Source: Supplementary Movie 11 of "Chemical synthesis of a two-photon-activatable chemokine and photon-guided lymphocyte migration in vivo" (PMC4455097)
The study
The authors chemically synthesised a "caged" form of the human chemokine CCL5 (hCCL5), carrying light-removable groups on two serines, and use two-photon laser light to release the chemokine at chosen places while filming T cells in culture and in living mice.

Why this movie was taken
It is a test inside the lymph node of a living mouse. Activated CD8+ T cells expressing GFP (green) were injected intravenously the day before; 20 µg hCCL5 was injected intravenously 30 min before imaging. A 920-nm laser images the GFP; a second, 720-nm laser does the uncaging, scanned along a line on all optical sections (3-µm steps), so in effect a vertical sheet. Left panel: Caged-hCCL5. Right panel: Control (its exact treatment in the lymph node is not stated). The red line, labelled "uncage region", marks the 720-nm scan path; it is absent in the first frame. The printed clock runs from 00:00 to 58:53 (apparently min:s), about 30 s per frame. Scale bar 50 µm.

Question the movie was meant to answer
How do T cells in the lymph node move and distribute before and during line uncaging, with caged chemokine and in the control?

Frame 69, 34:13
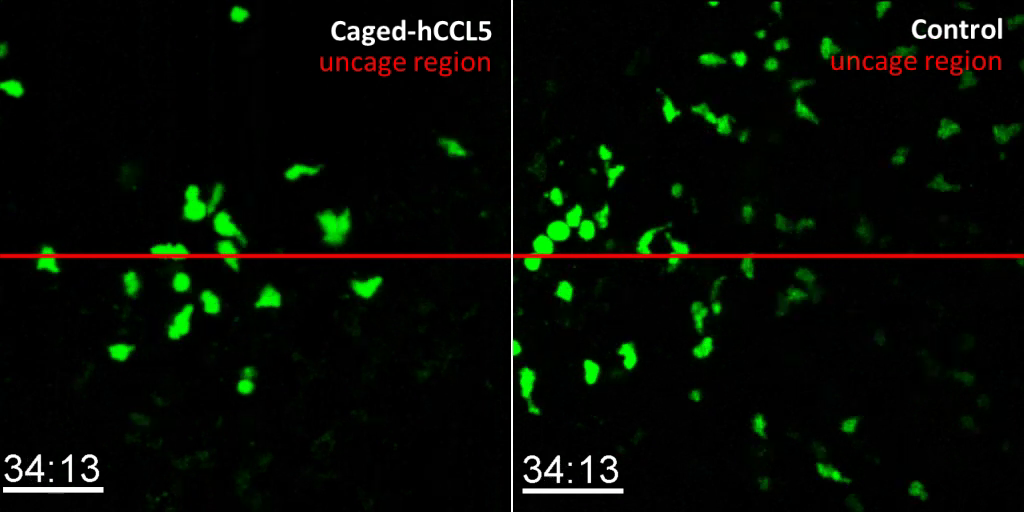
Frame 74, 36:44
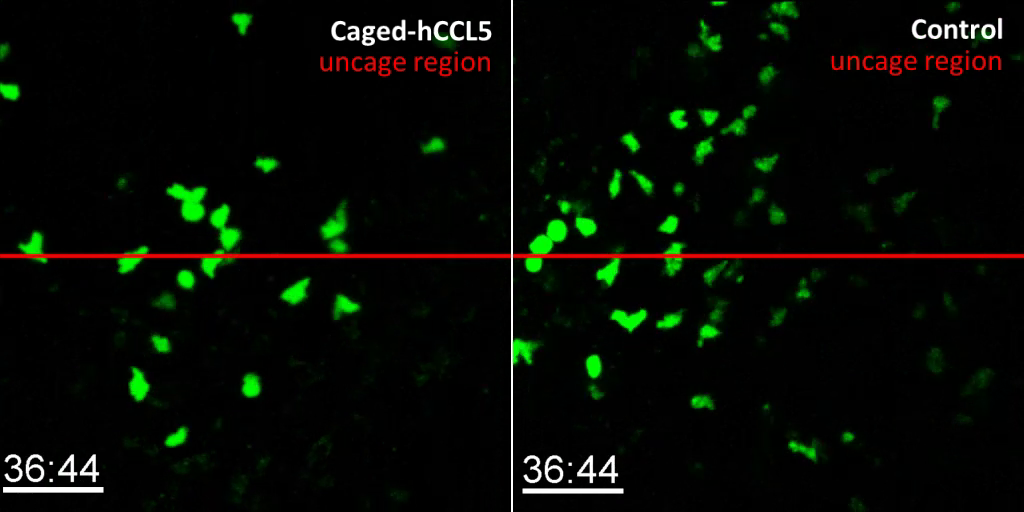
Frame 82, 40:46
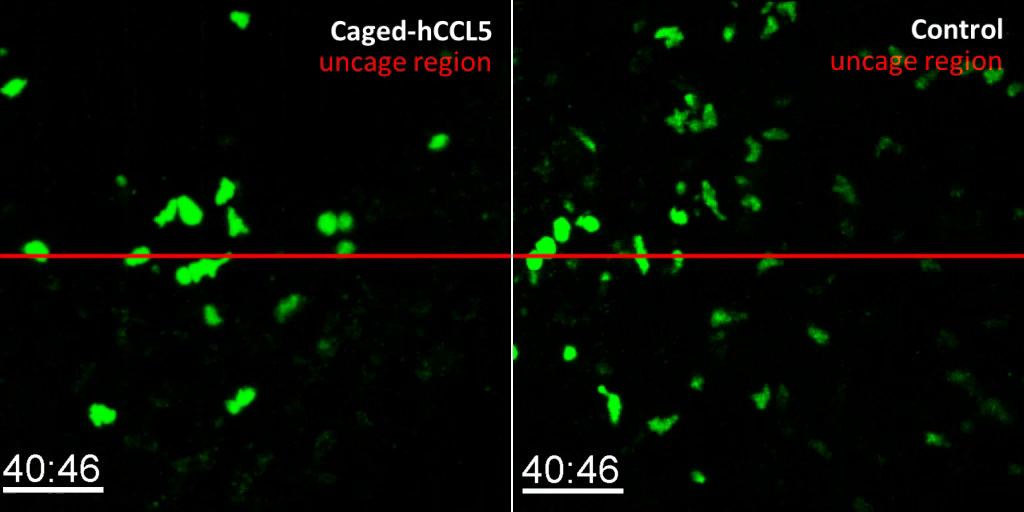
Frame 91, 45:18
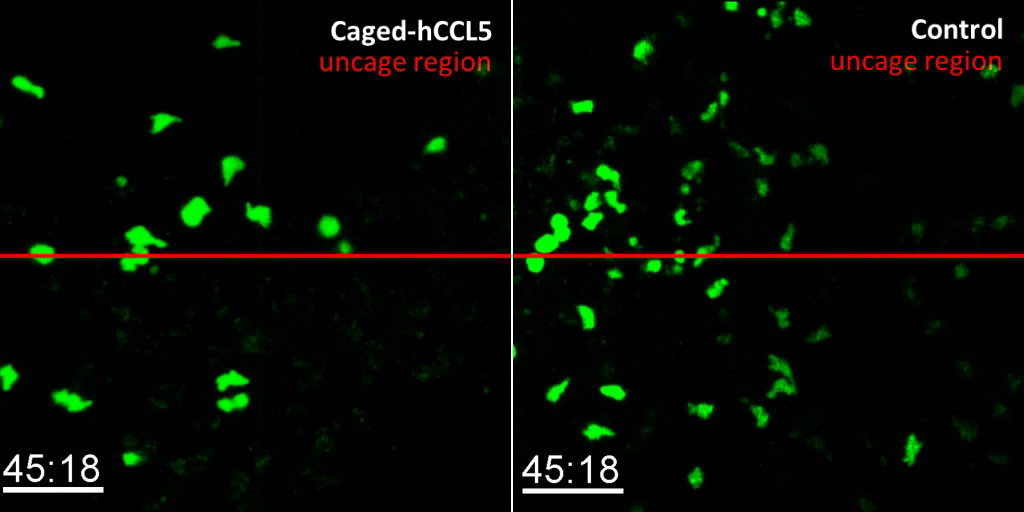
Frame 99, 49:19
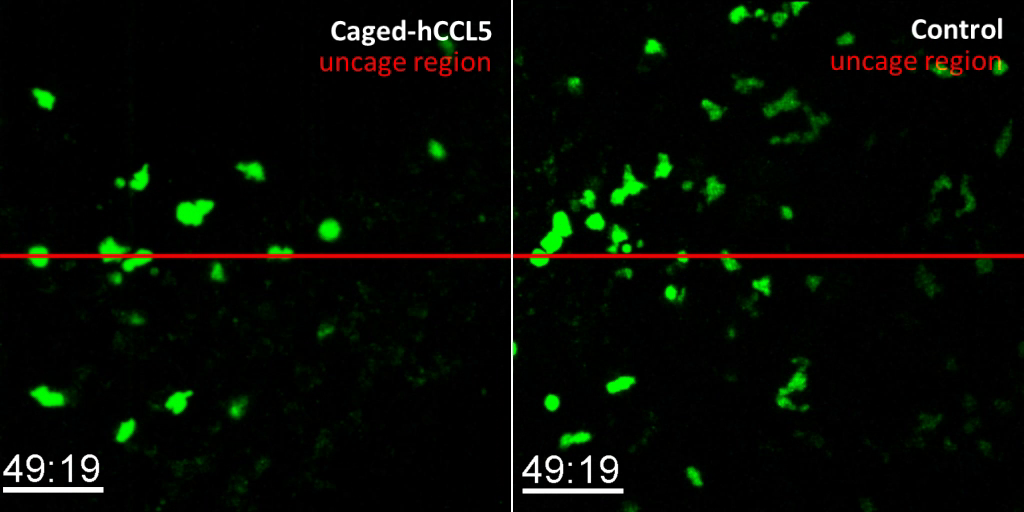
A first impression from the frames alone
At least two cells that reach the sheet during uncaging stay on it to the end, contrary to a reading of no trapping. Seen: a crawler below the line at 31:42-32:12 reaches it by 33:13, becomes compact and stays centred on the line until 58:53, about 25 min. A second cell lies stretched along the line from about 34:13. A cell at nearly the same spot, within several micrometres, is still there at 58:53, although its identity is uncertain while it is merged in a clump at 43:17-49:19. Neighbours moved at up to roughly 10 µm/min over the same period. A population count hides this: most cells turn over, but a minority may be stopped on the sheet. Inference: freed CCL5 with no gradient at its source, CCR5-triggered adhesion, contact with an unlabelled dendritic cell, or injury from repeated 720-nm exposure could each do this. The control also keeps round cells on its line, so a light effect or ordinary arrest remains a serious alternative.

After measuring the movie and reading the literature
Two T cells stop on the light-scanned sheet
In one mouse lymph node, one T cell clearly and a second probably stopped for about 25 minutes on the sheet where light released a chemokine, but cells stopped at least as often on the control line, so this movie does not show that the chemokine stopped them.

The test that matters most came out against a chemokine-specific reading of this movie. On the control line, 7 of 46 visits lasted 10 minutes or more; on the caged line, 2 of 30. Late in the movie half of all steps within 5 µm of the line are slower than 2 µm/min in both nodes. Light without chemokine, CCR5-deficient cells and depth cannot be tested with these files.

The cells themselves are real. One T cell crawls up from about 26 µm below the line, reaches it at 33:13, rounds up and stays within about 4 µm until the movie ends, 26 minutes later. I followed it in every frame. It is not always centred, partly because the tissue shifts. The second cell lies along the line from about 34 minutes; its place stays occupied, but it merges with others, so it is probably, not certainly, one cell.

Only 4-8% of mock lines in the caged node hold a stay as long as the first cell's. Yet other cells stop for 12-29 minutes away from the line, and one beside it had stopped before uncaging. The control's excess comes mostly from one left-edge group, begun by a cell that was immobile before the line appeared. Without that group, and without the two named cells, both panels fall within their mock ranges. Movie 11 is thus two cells against one cluster.

The two circle movies lean the other way. In caged tissue 4 of 16 and at least 5 of 38 visits to the scanned zone lasted 10 minutes or more; in the controls 0 of 10 and 0 of 9. Total time in the caged zones exceeded all 126 mock circles in each movie. But more arrivals alone would raise this, crowded cells can swap identity, speed inside is only in the slowest 8-11% of mock circles, and the longest stay in Movie 10 is only in the top 6%. Control circles held slow cells before uncaging. In vitro, cells lie along the light path, by eye and without a control panel.

The paper reports accumulation. In the passages and Fig. 4 I found no dwell time or speed near the source. Whether cells stop or disperse at an attractant source is an established question in neutrophils (PMC6856356); killer T cells gathering by related chemokines is known (PMC7669268). What is left as new is the dwell count.

Verdict: the stopped cells are seen; the cause is untested. Retention in the caged circle zones is somewhat more likely than not; for the line, ordinary arrest or a light effect explains the cells as well.

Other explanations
1. Ordinary arrest unrelated to the line (about 35-40% for A and B). For: cells stop off the line too; caged panel 27 min at dy -29 px, 29 min at -242 px, 14.6 min at +96 px, and two of these sites were occupied by stopped cells by frame 10, before the line; control static cells also predate the line. Against: only 4-8% of mock lines match A's stay.
2. Effect of 720-nm light or injury (about 20-25%). For: compact rounding; control line has more long visits than its mock lines (15.2% against 2.1%), if that node was scanned; fragments lie near the control line. Against: circle controls show 0 of 19 visits of at least 10 min; small bright objects do not peak within 5 µm of the line in either panel; caged near-line cells were not slow in frames 21-65 (4% <2 µm/min). A line may give more dose per point, and a light-plus-cage product effect is not excluded (dermal control had PBS).
3. Contact with an unlabelled dendritic cell or structure: invisible, untestable here; part of rival 1.
4. Replacement by another cell: excluded in projection for A; not excluded for B; depth is not visible.
5. Overlay, drift or splicing artefact: the same line fill was applied to mock lines; no repeated frames; drift explains part of A's wobble only.

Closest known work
PMC4455097 (source, opened): same cells and movies; reports attraction and accumulation. Left as new: single-cell dwell of one proven and one probable cell, and dwell counts in the circle zones. PMC6856356 (opened, passages; nearest independent paper): zebrafish neutrophils at wounds; says cells at an attractant source 'may stop and cluster or may disperse', set by receptor trafficking; clustering in one mutant was not from enhanced stopping. Same question; different cell, chemokine and cue. It cites Sarris 2012 ('Inflammatory chemokines direct and restrict leukocyte migration within live tissues'), which I did not find or read; it may already cover slowing near a source. PMC7669268 (opened, passages): CTLs gather by CCL3/CCL4 and are attracted to CCL5 in transwells; gathering at tumour targets, not arrest at freed chemokine. PMC3392659 (abstract only): chemokine-triggered arrest on endothelium, not in tissue.

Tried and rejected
Whole-frame registration gave implausible cumulative drift because moving cells dominate; landmark cells were used instead. The first mock-line script returned nothing and was rewritten. The scale bar was tracked as four 'cells' in a check and excluded later; it served as a positive control for the tracker. Small bright objects as a sign of light injury: no peak at the line. Not run: a circle-movie test matched for number of arrivals or crowding; dwell in the in vitro movies; depth. Movies 1, 3, 4 and 6-9 were not opened.

